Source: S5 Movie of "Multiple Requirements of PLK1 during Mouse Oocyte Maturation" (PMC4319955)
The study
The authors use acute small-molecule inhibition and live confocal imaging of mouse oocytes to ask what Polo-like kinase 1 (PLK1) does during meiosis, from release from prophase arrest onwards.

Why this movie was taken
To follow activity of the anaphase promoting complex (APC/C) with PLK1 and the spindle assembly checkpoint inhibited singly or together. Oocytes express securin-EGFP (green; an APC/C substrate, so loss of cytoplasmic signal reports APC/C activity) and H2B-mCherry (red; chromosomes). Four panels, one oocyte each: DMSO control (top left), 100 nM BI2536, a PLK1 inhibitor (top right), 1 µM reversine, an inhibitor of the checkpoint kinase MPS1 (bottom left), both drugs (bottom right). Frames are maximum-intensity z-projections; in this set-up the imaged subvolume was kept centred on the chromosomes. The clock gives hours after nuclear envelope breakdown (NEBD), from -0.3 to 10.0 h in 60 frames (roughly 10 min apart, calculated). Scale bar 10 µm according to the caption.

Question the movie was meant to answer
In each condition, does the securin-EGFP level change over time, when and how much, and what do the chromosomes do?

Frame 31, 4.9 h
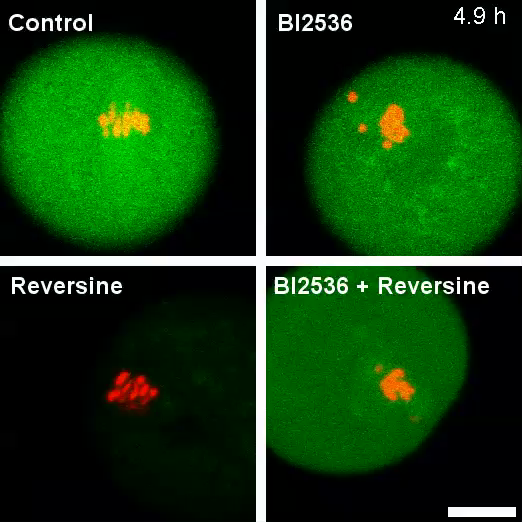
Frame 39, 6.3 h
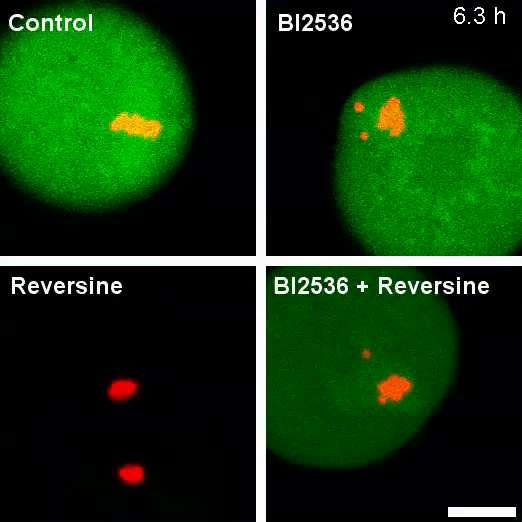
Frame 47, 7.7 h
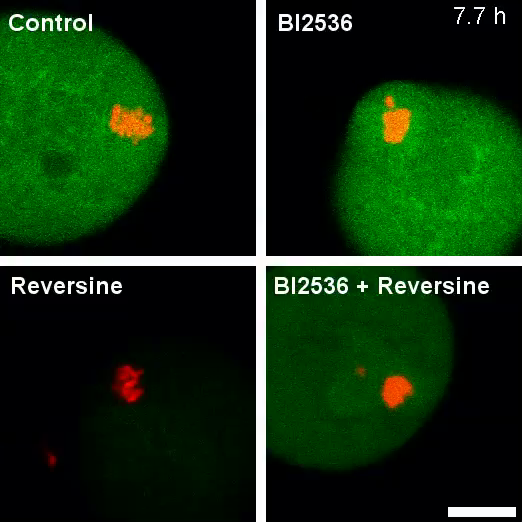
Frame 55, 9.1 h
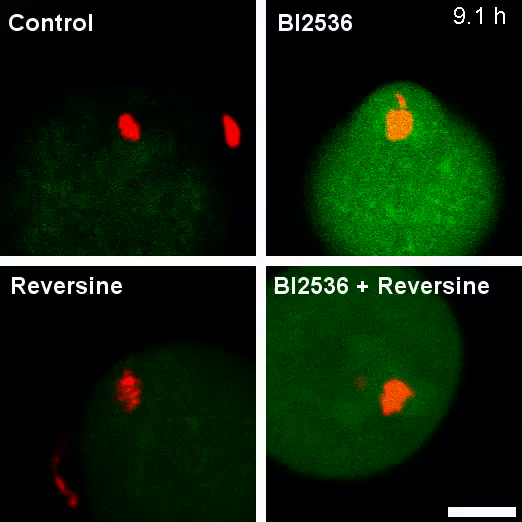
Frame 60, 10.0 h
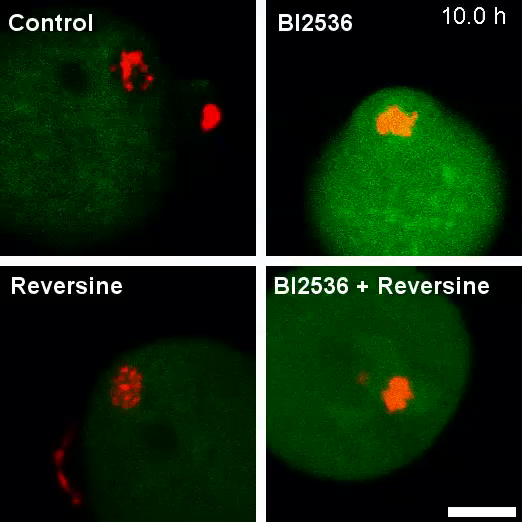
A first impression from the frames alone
Cortex bulges outward for hours without APC/C activity or homologue separation. Seen: the outline becomes a blunt shoulder over the chromosomes at about 6.1-6.3 h. It grows into a dome or cone by 7.5-8.4 h and persists to 10.0 h, while securin-EGFP stays high and the homologues remain in one mass. Established: polar body extrusion normally accompanies anaphase and falling CDK1, although chromatin near the cortex can locally specialise it. Inference: a chromatin- or spindle-derived signal, or a push from a spindle pole, may deform the cortex with the cell still in an M-phase-like state. This looks like the shape programme of polar body formation uncoupled from APC/C. The notes flag it as unexpected given reported loss of the actin cap after late PLK1 inhibition.

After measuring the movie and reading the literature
Egg surface bulges without the chromosomes separating
In one mouse egg cell treated with a PLK1 blocker, the surface over the unseparated chromosomes pushed out into a dome for about four hours, although a marker that normally disappears before division stayed high; this is one cell, the cause was not tested, and the paper's own figure shows the dome without discussing it.

This is a finding in one cell, and its cause could not be tested: the movie has no actin, microtubule or CDK1 label. The one internal comparison available, an oocyte given BI2536 plus reversine with its chromosomes at a similar projected distance from the edge, showed no bulge.

A mouse oocyte normally pushes out its polar body as the anaphase promoting complex destroys securin and cyclin B and the homologues part. In the single BI2536-alone oocyte the cortex domes outward without homologue separation. The dome is real. Against a circle fitted to the rest of the outline it rises from zero at frames 25-33 to 0.05 of the radius at 34-36, 0.13 at 37-40 and about 0.2 from frame 45 to the end, within 4 degrees of the chromosomes, and it survives every threshold tried. Curvature of its flanks is mostly negative but noisy, and negative values also occur in some frames without a dome. Late heights are approximate because the imaged plane changes. Securin-EGFP falls by about 10% while the control loses most of its signal, and the chromosomes stay in one mass.

The dome begins as the chromosomes come within about 40-45 px of the edge. A smooth oval around them, probably the spindle, reaches into it; another BI2536 oocyte does build a bipolar spindle. The simplest inference is that an eccentric spindle with its chromatin deforms the cortex. Push, signal and local softening cannot be told apart.

Evidence against a PLK1-specific programme: the control has a half-size shoulder over its metaphase plate before anaphase, and a dome appears in only 1 of 4 unsegregated BI2536-exposed oocytes with a visible outline. Two of the three round ones, in S6 and S7, are weak tests because drug came late and chromosomes were central.

Stable securin supports an inactive APC/C, but CDK1 is unmeasured. Wei and colleagues, the nearest paper opened, induced protrusion without proteolysis by inhibiting CDK1, and reported that metaphase spindles do not cause protrusion even after long dwell. This oocyte is either an exception or one whose CDK1 had slipped. Later work found that late BI2536 prevents the actin cap. What remains new is one held dome without a CDK1 inhibitor or a furrow.

The authors print this oocyte, dome included, in Fig 5A; the passages read do not mention it, and averages of four oocytes give no frequency. Decisive tests: dome frequency against three-dimensional pole-to-cortex distance, with a CDK1 reporter and actin label, in BI2536 and in APC/C-blocked, PLK1-active oocytes.

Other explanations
1. Partial fall in CDK1 activity, which securin does not report. For: Wei 2018 got protrusion with proteolysis blocked when CDK1 was inhibited. Against: in this cell the chromosomes stay condensed and no furrow forms in about 4 h. Untested; about 30% as a contributor.
2. Z-subvolume or tilt. For: the imaged volume follows the chromosomes, r falls after frame 48, frames 48-50 look like a rotation. Against: already present at frames 37-44 with r about 104 and the rest of the outline fitting to 0.4-0.6%. About 7% as whole cause; likely to distort late heights.
3. Zona or neighbour contact, deformation in the dish. No transmitted light; background stretch shows only compression blocks. Against: peak stays within 4 deg of the chromosomes through the apparent rotation. About 10-15%.
4. General cortical softening by drug, light or overexpressed securin, chromatin merely nearby. Untested; about 10%.
5. PLK1-specific uncoupling of the polar body shape programme (strong form of the reader's view). Against: absent in 3 of 4 unsegregated BI2536-exposed oocytes with a visible outline, and a milder shoulder in the control. About 10%.

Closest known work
Nearest, PMC6168559 (Wei 2018; opened in passages). Same: mouse meiosis I, cortical protrusion with securin stabilised and homologues unseparated. Differs: CDK1 inhibitors were needed, furrowing followed, and metaphase spindles are said not to cause protrusion even after long dwell. Left as new: one oocyte with a held dome, no CDK1 inhibitor and no furrow, CDK1 not measured.
PMC9993042 (PLK1 and Cdc42/actin 2023; opened in passages): BI2536 in late metaphase I prevents the actin cap; no bulge found in the passages read. Differs: brief late drug, 5 uM or 250 nM.
PMC3690527 (Dehapiot 2013; opened in passages): Ran-GTP/Cdc42/N-WASP polarity over chromosomes; first polar body can form with Cdc42 blocked; actin cap begins in late prometaphase I. Differs: protrusion described at anaphase.
PMC3179692 (opened in passages): cap protrudes as a cone in activated MII eggs, without spindle. Differs: meiosis II.
PMC8448345 (opened in passages): two protrusions in anaphase II. Differs: activated MII.
PMC7341875, PMC3832532, PMC5575893: abstracts only, no match seen.

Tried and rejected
Circle fit to the whole outline: absorbed part of the bulge; replaced by a fit excluding the chromosome sector. Tip radius of curvature: 53-58 px in BI2536 frames 26-34 and 38-56 px after, overlapping, and 46-64 px in the control, so not evidence. Flank curvature: negative in some frames without a dome (BI2536 34, control 24 and 32, reversine 28), so supporting only. Outlines after anaphase in control and reversine panels: signal too weak, discarded. Hull concavity: uninformative with a clipped cell. Background stretch for the zona: compression blocks only. S6/S7 solidity: segmentation poor (0.89-0.99), not used; chromosome offset 0.09-0.36 r is rough. Frozen or spliced frames: none in BI2536 36-60.

